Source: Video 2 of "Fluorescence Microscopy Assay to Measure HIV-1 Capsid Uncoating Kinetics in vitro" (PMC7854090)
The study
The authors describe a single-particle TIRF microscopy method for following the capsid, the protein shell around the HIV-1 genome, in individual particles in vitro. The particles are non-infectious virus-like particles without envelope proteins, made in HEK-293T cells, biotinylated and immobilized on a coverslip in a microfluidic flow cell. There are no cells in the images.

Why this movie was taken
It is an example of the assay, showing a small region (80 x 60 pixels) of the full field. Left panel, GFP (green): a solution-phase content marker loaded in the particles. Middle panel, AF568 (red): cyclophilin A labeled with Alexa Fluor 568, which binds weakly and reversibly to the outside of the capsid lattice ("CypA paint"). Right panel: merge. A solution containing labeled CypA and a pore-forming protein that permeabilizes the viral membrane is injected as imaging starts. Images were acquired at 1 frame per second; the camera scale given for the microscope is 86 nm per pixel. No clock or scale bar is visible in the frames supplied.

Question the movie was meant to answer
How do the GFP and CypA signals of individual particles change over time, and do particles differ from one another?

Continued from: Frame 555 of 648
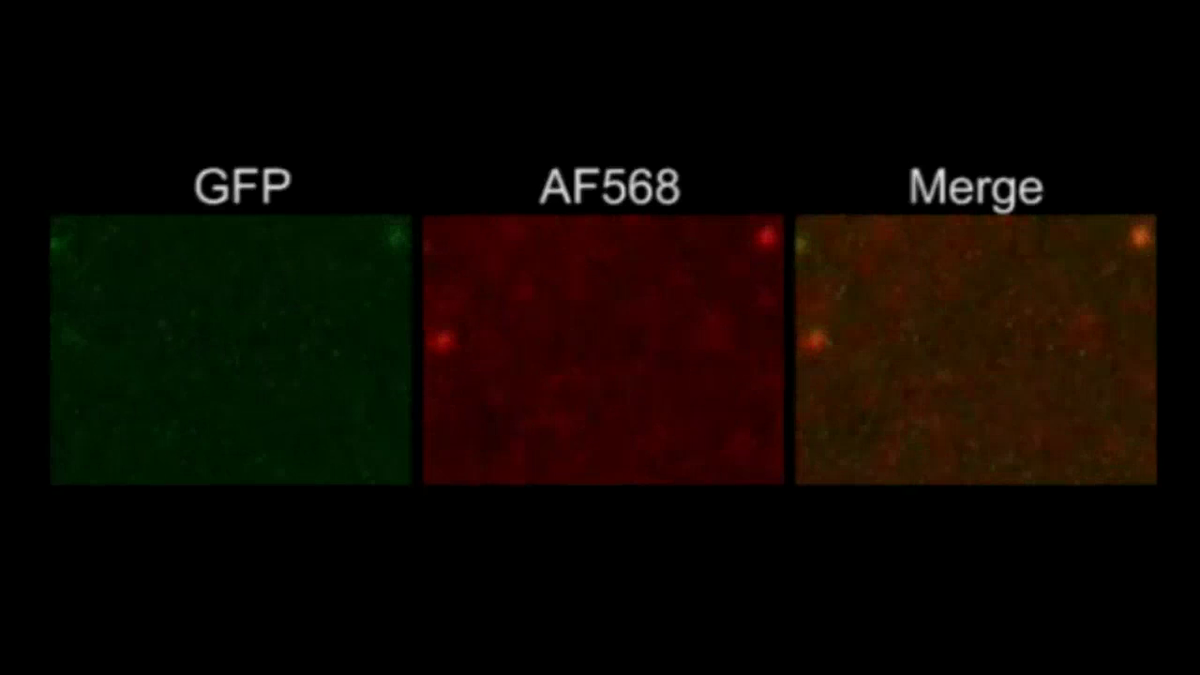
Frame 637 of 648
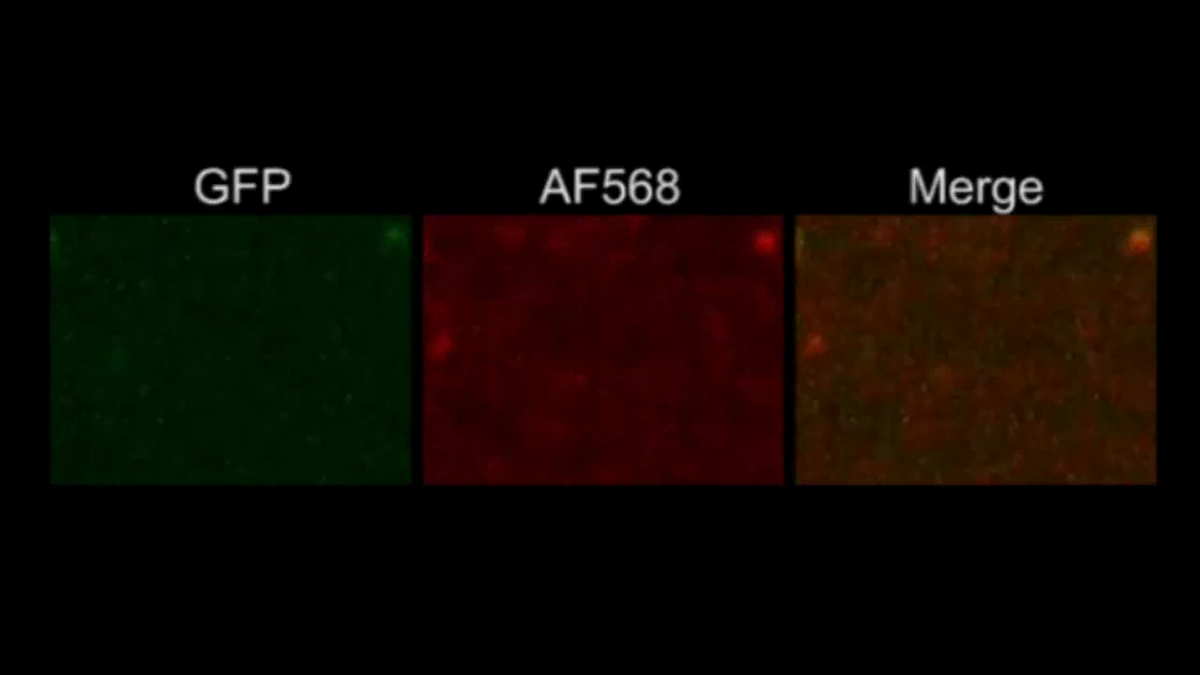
The left-edge capsid is now losing CA, as expected for a shell that has already opened. Its CypA, which started to weaken near frame 547, about a minute after its trapped GFP first dropped, is down to about 60% by 580, holds near half to about 620 with some fluctuation, and is weaker again by 637. The upper-right particle binds CypA at nearly full strength over the same period, so a general drop in CypA or focus is unlikely. Because the weakened signal lingers for at least 40 seconds, part of the lattice is probably still in place, and loss is slower than in the lower-right capsid. No clear GFP remains there, supporting the earlier reading that contents escaped before most of the lattice was lost.

The upper-right lattice has now lasted more than seven and a half minutes since exposure. Its weak GFP persists too, though about a third dimmer than before frame 545. This favours a closed capsid with some bleaching, though GFP held by other means remains possible. The upper-left particle shows no new event.

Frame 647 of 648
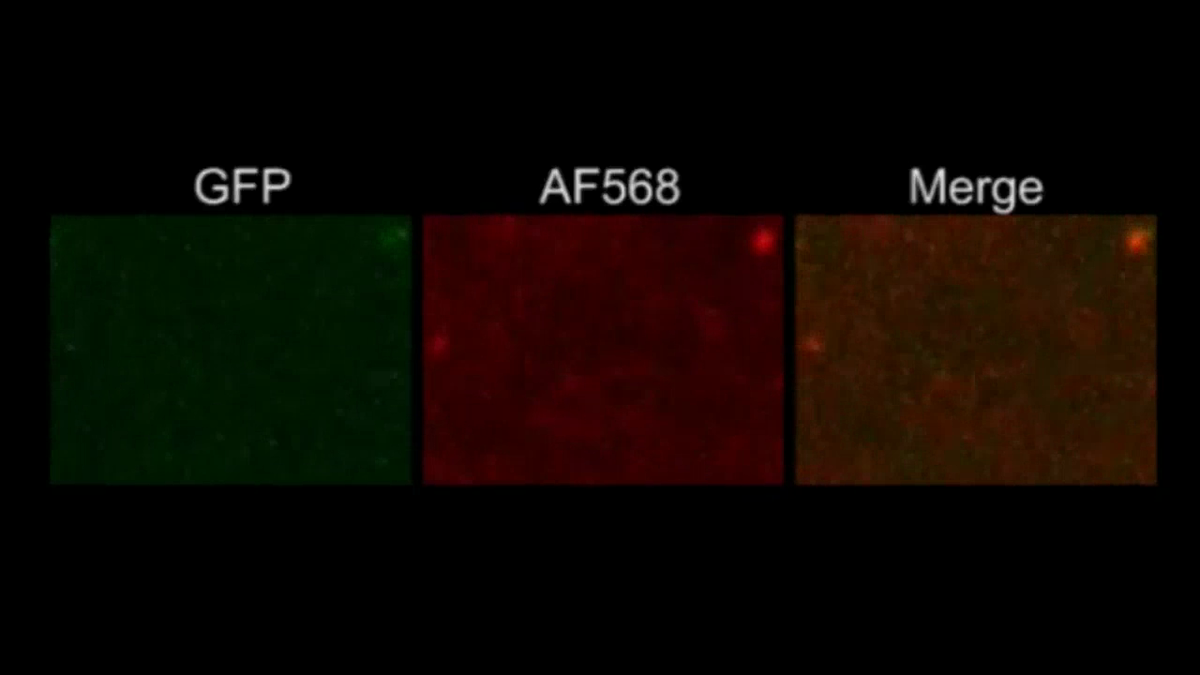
The two surviving lattices show no new step, so the movie ends with one capsid probably part-way through disassembly and one still stable. The left-edge remnant binds CypA weakly and erratically: its signal nearly vanishes at frame 639, then is faint but visible again at 647. Because CypA keeps exchanging, a small patch of CA would hold only a few labeled molecules at a time, so this flicker fits a residual lattice, although background noise contributes. Its complete loss is not recorded.

The upper-right particle still binds CypA strongly and keeps its weak GFP, most simply a capsid closed for nearly eight minutes, though the GFP is too faint to prove it.

Across these few particles, membrane breach, capsid opening and lattice loss each happened at different times. Where trapped GFP could be followed, it usually left before most CypA sites did, which suggests that a local defect precedes collapse, after a delay that varies between capsids.

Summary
Each immobilized particle holds GFP behind a membrane, with a small fraction trapped in any closed capsid. Labeled CypA reaches the CA lattice only after the membrane is breached. All nine membranes were sealed at frame 1. They were breached between about frames 65 and 308 (roughly 1 to 5 minutes at one frame per second), most of the GFP usually leaving as CypA bound. Four particles kept no lasting GFP remnant, so their capsids were probably leaky: the first lost half its CypA in about 20 seconds, the bottom one faded in two stages to about frame 320, the left neighbour faded by about 291, and the right-hand one bound CypA only from frames 311 to about 335. Four capsids kept trapped GFP, then probably opened at about frames 177–185 (lower-right), 303–323 (upper-left, from the full-field movie), 391–395 (central) and from 477 (left-edge), while CypA stayed bound. Their lattices failed later: the first three were lost or mostly lost, the left-edge one only partly by the end. The upper-right lattice remained stable at frame 647.

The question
In most particles GFP falls abruptly at membrane breach as CypA appears (frames 157–159). Some keep a GFP remnant, which is lost in a second step while CypA persists (lower-right, frames 159 and 309); CypA then declines. Particles clearly differ: in breach time, in whether GFP is retained, in the delay before CypA loss, and in how long lattice without retained GFP survives (under 30 seconds in the right-hand particle). All nine bind CypA, and one lattice never fails. The movie answers clearly that signals change asynchronously, with abrupt GFP release at breach and more graded CypA loss. It answers only partly what each step means, because remnants are faint, one particle is badly clipped here, and nine particles cannot give rates.

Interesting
First, opened lattices waited different times before their main CA loss: nearly three minutes (lower-right, after losing about a fifth near frames 300–310), but only about 40–70 seconds in the upper-left, central and left-edge ones. Defect position or lattice stabilization could set the delay. I am fairly sure of the difference but not its cause. Many more traces, with and without IP6 or with CA stability mutants, would test it.

Second, capsids that kept no GFP still differed in lifetime. The right-hand one lost half its CypA within about 12 seconds, whereas the bottom one lost more than half by frame 191, then held a weak signal for over a minute. The bottom particle may have held two cores, or a partial lattice that was unusually stable. I am confident of the traces, not of the cause. Electron microscopy of the same preparation and brighter capsid labels could separate these.

Third, some GFP does not behave as one trapped pool. The upper-left particle kept about half its GFP at breach, and the central one kept a faint residue after its main drop until about frame 495, as CypA fell. Multiple capsids or particles in one spot, or GFP tethered to the core as uncleaved Gag fusion, could explain these; bleaching is possible for the residue. This is tentative. Comparing cleavage-site mutants and varying illumination would test it.

